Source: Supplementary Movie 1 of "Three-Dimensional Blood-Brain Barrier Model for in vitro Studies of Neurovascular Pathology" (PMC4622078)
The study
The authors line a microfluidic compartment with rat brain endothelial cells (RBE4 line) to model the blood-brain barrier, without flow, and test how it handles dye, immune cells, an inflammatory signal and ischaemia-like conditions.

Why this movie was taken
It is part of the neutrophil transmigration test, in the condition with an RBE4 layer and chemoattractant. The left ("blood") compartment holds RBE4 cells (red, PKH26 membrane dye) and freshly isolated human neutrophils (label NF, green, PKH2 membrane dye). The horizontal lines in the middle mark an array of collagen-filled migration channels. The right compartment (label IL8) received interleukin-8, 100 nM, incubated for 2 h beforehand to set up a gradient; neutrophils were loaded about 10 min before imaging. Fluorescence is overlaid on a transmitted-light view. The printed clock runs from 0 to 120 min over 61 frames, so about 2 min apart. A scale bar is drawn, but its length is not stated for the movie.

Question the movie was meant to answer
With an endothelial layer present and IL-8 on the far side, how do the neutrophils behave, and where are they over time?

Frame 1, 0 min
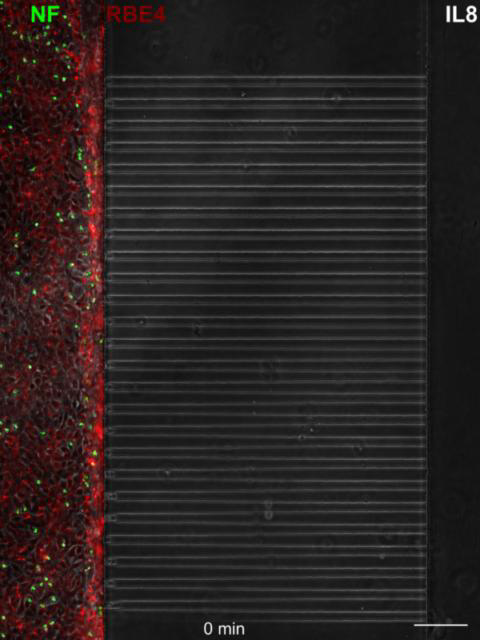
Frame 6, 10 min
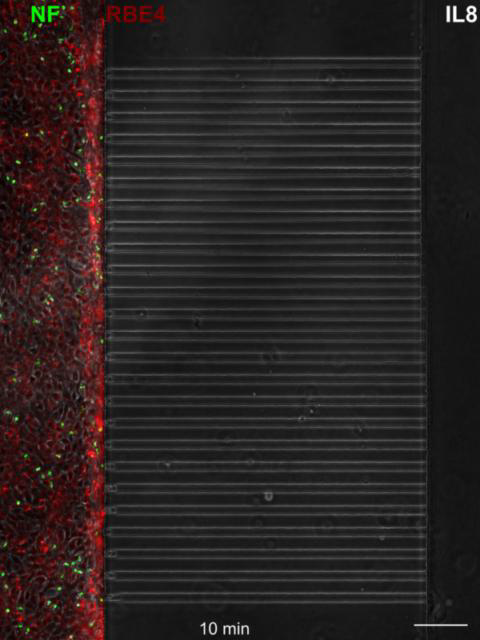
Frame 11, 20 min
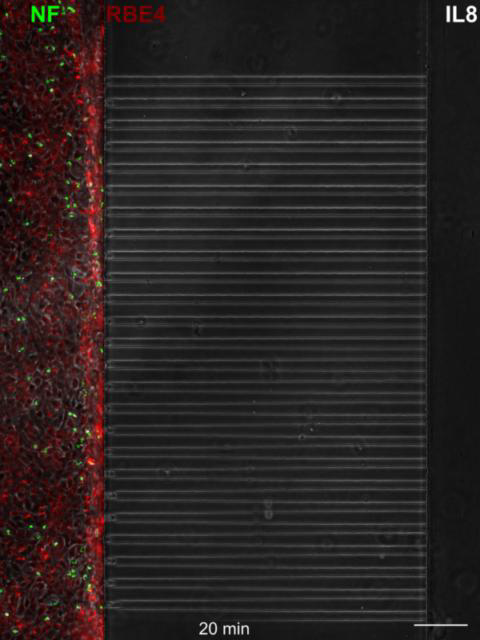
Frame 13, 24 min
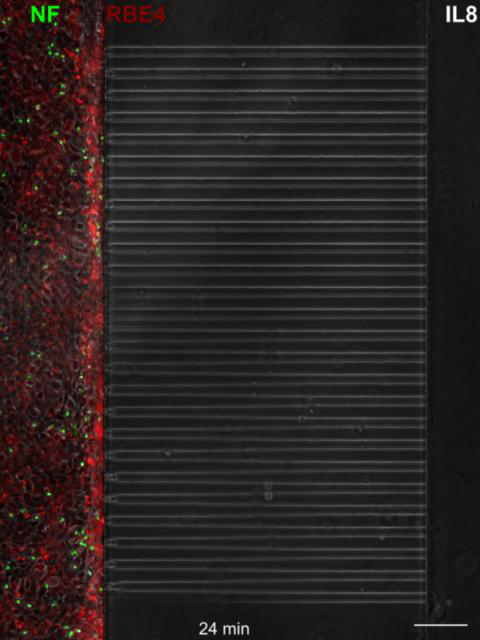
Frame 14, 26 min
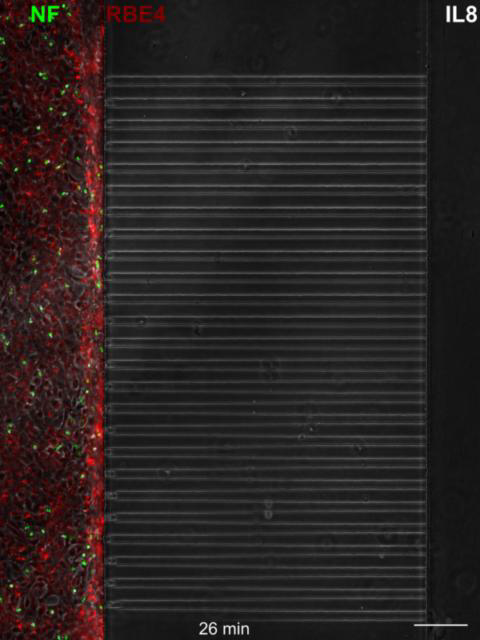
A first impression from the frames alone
Neutrophils reach the channel mouths but none is detected in the collagen during two hours. Seen: about 13 PKH2-labelled neutrophils lie at the outer edge by 10 min and cells remain there to 120 min, but none is detected in a channel in any frame, although the cells keep moving. Established in the study's companion movies: without endothelium, or with human umbilical vein endothelium, neutrophils do enter channels. Inference: restraint acts at a step after arrival, such as opening an RBE4 junction, crossing basement membrane or pushing a first protrusion into collagen. A species mismatch between human integrins and rat ligands could give the same result without any special brain-endothelial barrier.

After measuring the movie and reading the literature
No neutrophil enters channels past rat brain endothelium
In this two-hour movie, human neutrophils move about beside a wall of rat brain endothelial cells and none is found inside the collagen channels beyond; the paper already reports this, and the movie cannot show which step stops them.

Human neutrophils were placed inside a chamber lined by rat brain endothelial cells, with IL-8 on the far side of collagen-filled channels. The first reader saw cells at the outer edge and none in the channels, and proposed that they are stopped after arriving at the channel mouths. The tests that would settle this, depth imaging, junction or basement-membrane stains and an IL-8 tracer, cannot be run on the movie.

The empty channels hold up. No labelled cell was detected beyond the wall in 61 of 61 frames; the same test found 8-10 per frame without endothelium. Because many neutrophils are poorly dyed, I also looked for moving objects in transmitted light. Of 54 frames tested, 49 gave 0-4 blobs and five gave more, against 21-27 per frame in the control. The five, and the seven untested frames, showed no visible neutrophil by eye. The first few pixels past the wall are unresolved. The movie is a stitched mosaic, and in frame 38 its layers slip by 12 pixels, so neutrophils look as if they had escaped.

"Reached the mouths" is not supported. About ten cells are near the wall at the start, 17 at 10 min and 7-12 near the end. Measured along the wall, 622 edge observations do not cluster at the channels: about 40% face one, against 36% expected. Edge positions turn over, 18 of 51 still occupied after two minutes. The edge share of detected cells falls by nearly half, but in frames with the same stitching offset the edge count is almost steady at the main threshold, so I do not claim a retreat. The chamber is ten times taller than the channels by design, so an edge cell may be far above an opening.

Movie 3 is a zoom of this same recording. In the HUVEC movie the layer looks sparse and an endothelial process already occupies the channel that a neutrophil enters.

The paper reports the main result: none crossed in two hours, and one of 300 entered by 90 min in its count. With 80-100 cells in view, zero is what that rate predicts. Figure 2c-e shows and plots it; Fig. S4 was unavailable.

Elsewhere, few neutrophils crossed unstimulated human umbilical vessels (PMC9046410), so a resting lining is an ordinary explanation. CXCL8 alone drew neutrophils across a human brain endothelial line (PMC9371542), so brain endothelium as such need not block them. Species mismatch remains possible.

Conclusion: a real result, already in the source paper; the proposed step of arrest is untested.

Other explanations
Likelihoods overlap, because causes can act together; none was tested directly in these movies.
1. Resting endothelium (0.35). No inflammatory activation is described for this test. Very few neutrophils crossed unstimulated HUVEC vessels in PMC9046410. Against as a general rule: CXCL8 alone recruited neutrophils across the human brain line hCMEC/D3 (PMC9371542).
2. Species mismatch, human cells on rat line (0.2). The hCMEC/D3 result fits. Against the simplest form: mouse ICAM-1 is reported to bind human LFA-1 (PMC5742583); rat not tested there.
3. Gradient flat, weak or desensitising on the lumen side (0.25). IL-8 at 100 nM was primed for 2 h in a static device. No clustering at mouths and no clear drift toward channels (lumen mean dx within about 0.25 px by distance bin) fit. Against: strong directed entry without endothelium, though a layer could change the gradient. No tracer was imaged.
4. Few cells ever near a low opening (0.3). Fits the geometry and the absence of clustering. Against as a sole cause: the openings do not prevent entry without endothelium.
5. Missed cells or stitching loss (0.05). Detectors work in Movie 2; the first 4-6 px and a seam strip remain open.
The HUVEC comparison is not clean: the layer looks sparse, a red endothelial process already lies in the channel the neutrophil enters, and it is a short crop, 12-28 min. The no-endothelium movie lasts 22 min and already has cells in channels in its first frame.

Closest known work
Nearest: PMC4622078, the source paper (opened), same experiment and same finding. Left as new: only the descriptive counts that edge cells do not cluster at mouths and do not pile up.
PMC9046410 (opened): very few neutrophils crossed unstimulated HUVEC vessels in a gel chip; after TNF they crossed and in collagen stalled within 150 µm. Differs: human umbilical cells, fMLP.
PMC9371542 (opened): CXCL8 below human brain endothelium recruited neutrophils. Differs: transwell, human line, opposite outcome.
PMC11447289 (opened): neutrophil crossing of human brain-like endothelium with pericytes under cytokine stimulus; differs in stimulus and question.
PMC5742583 (opened): cross-species LFA-1/ICAM-1 binding, mouse not rat.
PMC3608600, PMC8167051, PMC3448630 (openings only, not opened): steps after endothelial crossing.

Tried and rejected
Whole-frame channel registration: ambiguous because channels repeat every 21.8 px, so debris, lumen and local blocks were used too. Transmitted-light blob count without removing static debris: too many false hits. Cells apparently outside the red layer in frame 38: layer misalignment. Movie 3 as a replicate: same recording. Edge-share decline as retreat: weakened by the constant-offset check. Gathering at channel mouths: not found. Single-cell tracks were not attempted, given tile jumps and 2-min steps.

